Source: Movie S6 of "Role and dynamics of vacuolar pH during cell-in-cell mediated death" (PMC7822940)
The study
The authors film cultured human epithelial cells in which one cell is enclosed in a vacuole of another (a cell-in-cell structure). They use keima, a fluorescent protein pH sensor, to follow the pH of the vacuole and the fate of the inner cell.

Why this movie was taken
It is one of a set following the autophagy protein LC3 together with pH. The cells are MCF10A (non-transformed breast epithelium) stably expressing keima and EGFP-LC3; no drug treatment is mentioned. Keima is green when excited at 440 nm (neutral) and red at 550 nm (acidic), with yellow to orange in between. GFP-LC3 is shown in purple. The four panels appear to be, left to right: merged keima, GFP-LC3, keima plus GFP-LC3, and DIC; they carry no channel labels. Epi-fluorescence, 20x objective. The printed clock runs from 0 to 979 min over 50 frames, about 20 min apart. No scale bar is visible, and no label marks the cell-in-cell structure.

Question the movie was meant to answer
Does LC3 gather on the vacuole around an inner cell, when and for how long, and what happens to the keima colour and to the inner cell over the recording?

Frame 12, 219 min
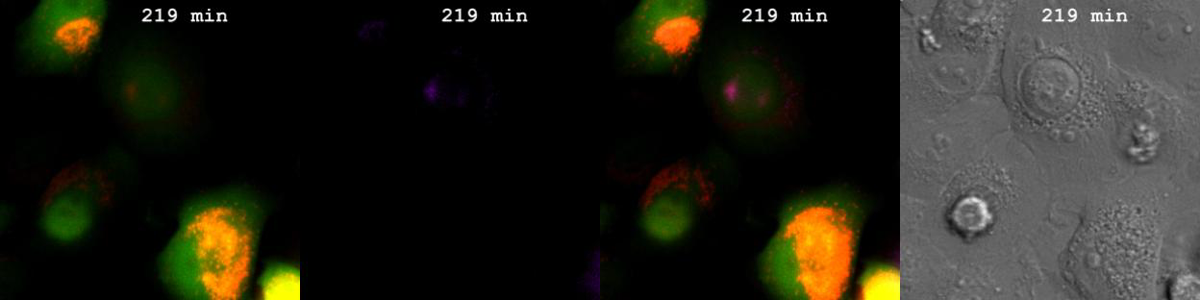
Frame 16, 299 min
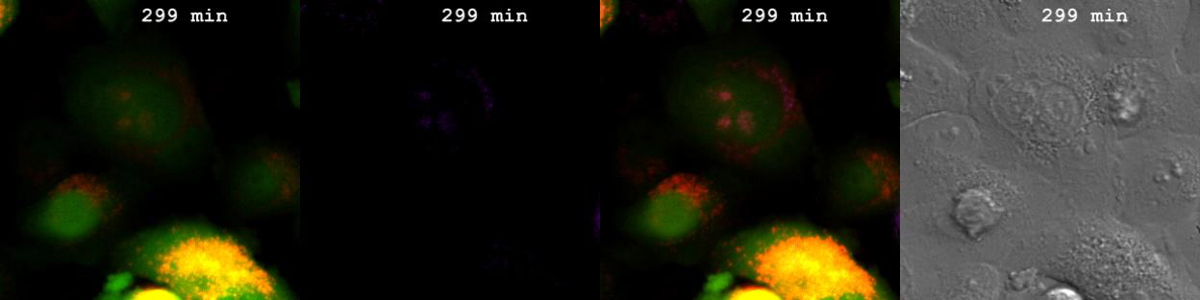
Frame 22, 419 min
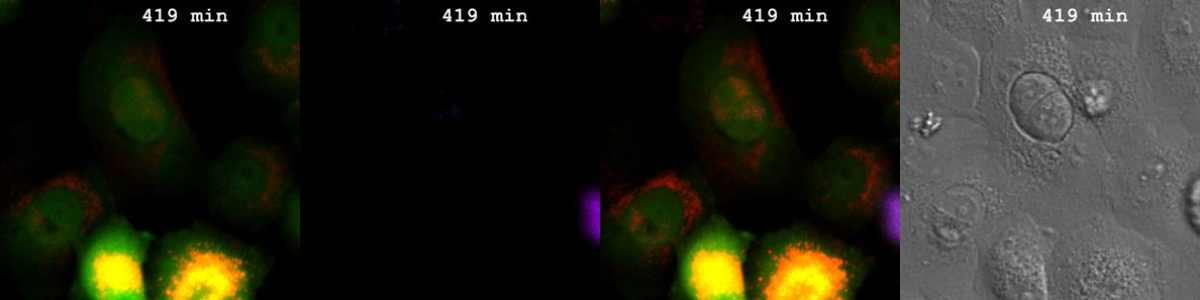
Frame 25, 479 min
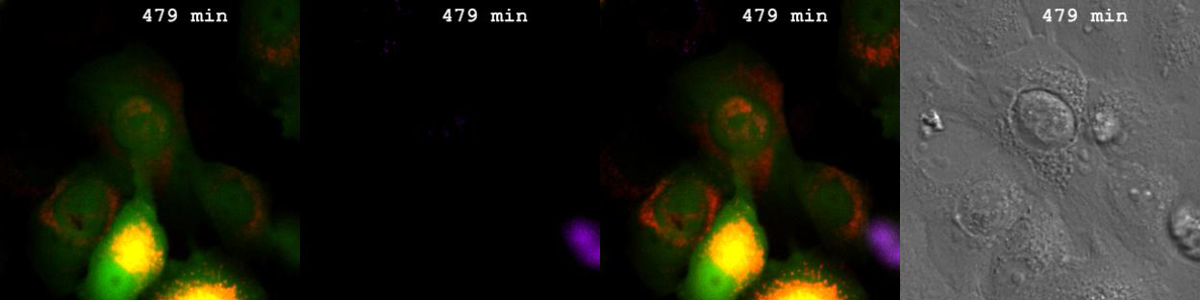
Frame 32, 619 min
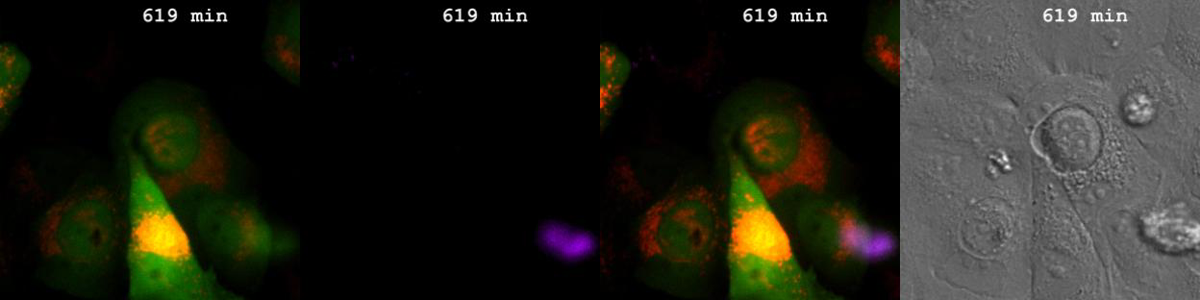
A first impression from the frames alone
One enclosed body may have divided inside its host, and both products left alive. Seen: a single round, sharply outlined disc (139-219 min) gains a second acidic-excitation spot opposite the first at about 219 min. It broadens, a line crosses it at 259-299 min, and each half then has its own spots. Two bodies share one outline until about 799 min, and by 839 min two similar flat cells with nuclei lie beside the host. Known: dividing cells round up and split their lysosomes between daughters, and division of inner cells is reported but rare. Inference: rounding, bipolar spots, broadening and partition in that order fit mitosis better than a hidden second cell turning into view. Division inside a host followed by release of both daughters would turn the vacuole into a temporary shelter. No chromosomes or furrow were resolved, and the round stage is long for a normal mitosis.

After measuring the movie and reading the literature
A swallowed cell divides; both daughters leave alive
In one filmed case, a living cell enclosed by another cell appears to divide in two inside its host, and about eight hours later both daughters flatten out as live cells beside the surviving host.

Limits first. There is no DNA or membrane marker, no depth information and only one frame every 20 min, so chromosomes and a sealed vacuole are inferred. The claim rests on one enclosed cell in Movie S6.

Within those limits the finding holds. From 139 to 219 min the host contains one outlined inner cell of nearly constant area (3012-3234 px2). Nucleoli-like spots are visible in it early on, so its round shape is that of an enclosed cell, not a long mitosis. Its acidic vesicles form one cluster until a second appears opposite at 219 min. At 259 min a straight bar crosses the cell between the clusters, as a metaphase plate looks in DIC. A bar detector scores it 27.8 against at most 19.5 in eleven other frames. At 279 min the cell is longer with two densities, at 299 min there are two bodies, and from 319 min each has nucleoli with a membrane between them. Not every measure is tidy: the bar lasts one frame, the detector misses the paired densities (11.6), and three red spots rather than two are seen at 279-319 min.

The daughters share one vacuole for about eight hours. A gap or ruffled rim is clear from about 459 min, but not during division, so deep unsealed invagination is not excluded. Their displayed keima colour drifts but never becomes uniformly red as in dying inner cells. At 799 min the vacuole opens; by 819-839 min the two bodies have become two flat nucleated cells beside the surviving host.

Division repeats in 1 of 5 other movies. In Movie S2 (MCF7) an enclosed cell shows a plate at 139 min (score 20.0 against at most 12.4 in other frames) and is two cells by about 180-200 min. Those daughters redden and break down. Exit repeats in 0 of 5. Two divisions with opposite fates, in different cell lines, say nothing about cause and do not support a shelter role.

The paper mentions neither division. It uses Movie S6 as one of two live-cell LC3 cases, and Fig. S3B starts after the S2 split. The biology is known: a review gives division inside the host in 0.8% of MCF10A and 9% of MCF7 inner cells, and release in 18% and 12%; others list both fates. What is left as new is one followed cell that does both. It also means that one of the paper's two live-LC3 inner cells was a dividing, later escaping cell; whether LC3 has anything to do with that is untested.

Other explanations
1) Hidden second inner cell turning into view (about 0.03). For: widefield, varying focus, three red spots. Against: one outline of near-constant area for 80 min, then bar, paired densities and two bodies in consecutive frames.
2) The disc is a host nucleus (below 0.01). Against: nucleoli-like host bodies persist outside it, it holds its own acidic spots, a gap later surrounds it, and its halves spread as cells.
3) Division while deeply invaginated but not sealed (about 0.2, not excluded). For: no visible gap at 239-379 min and a later exit. Against: host granules and host LC3 signal surround the disc from about 139 min.
4) The host divided instead (about 0.01). Against: one host lysosome field throughout.
5) The flat cells are neighbours that moved in (about 0.05). Against: frames 40-43 show the two bodies with their red caps opening into the two flat cells.

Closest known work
Nearest: PMC10907354 (opened), review citing Overholtzer et al.: 0.8% of internalised MCF10A and 9% of MCF7 cells divide inside the host; 18% and 12% are released; released cells look normal and can divide. Same: both fates, both cell lines. Differs: counted separately; the passages read do not follow one cell through division inside and exit of both daughters. That joint sequence, in one case, is all that is left as new.
PMC8534218 (opened): mitosis within the host and escape listed as fates of the entotic inner cell.
PMC7563411 (opened): inner cell can divide in the host or escape; inner-cell division listed as observed.
PMC5505699 (opened): mitosis drives entry; passages read concern division before entry.
PMC10418304 (opened): matched passages give entry triggers only.
The original 2007 report was not opened.

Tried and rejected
Automatic outline tracing failed at 279-379 and 699 min; hand axes used. Volume test not possible: no reliable daughter outlines, no z. Dark-gap minimum as proof of closure: minimum fell at the search-box edge, not used. LC3 ring measure: mean disc signal exceeds the 36-50 px shell in all frames measured, against a clean LC3 ring on the vacuole, though confounded by focus and possible keima spill. A temporary-shelter function: rejected as untested, and the S2 daughters died.

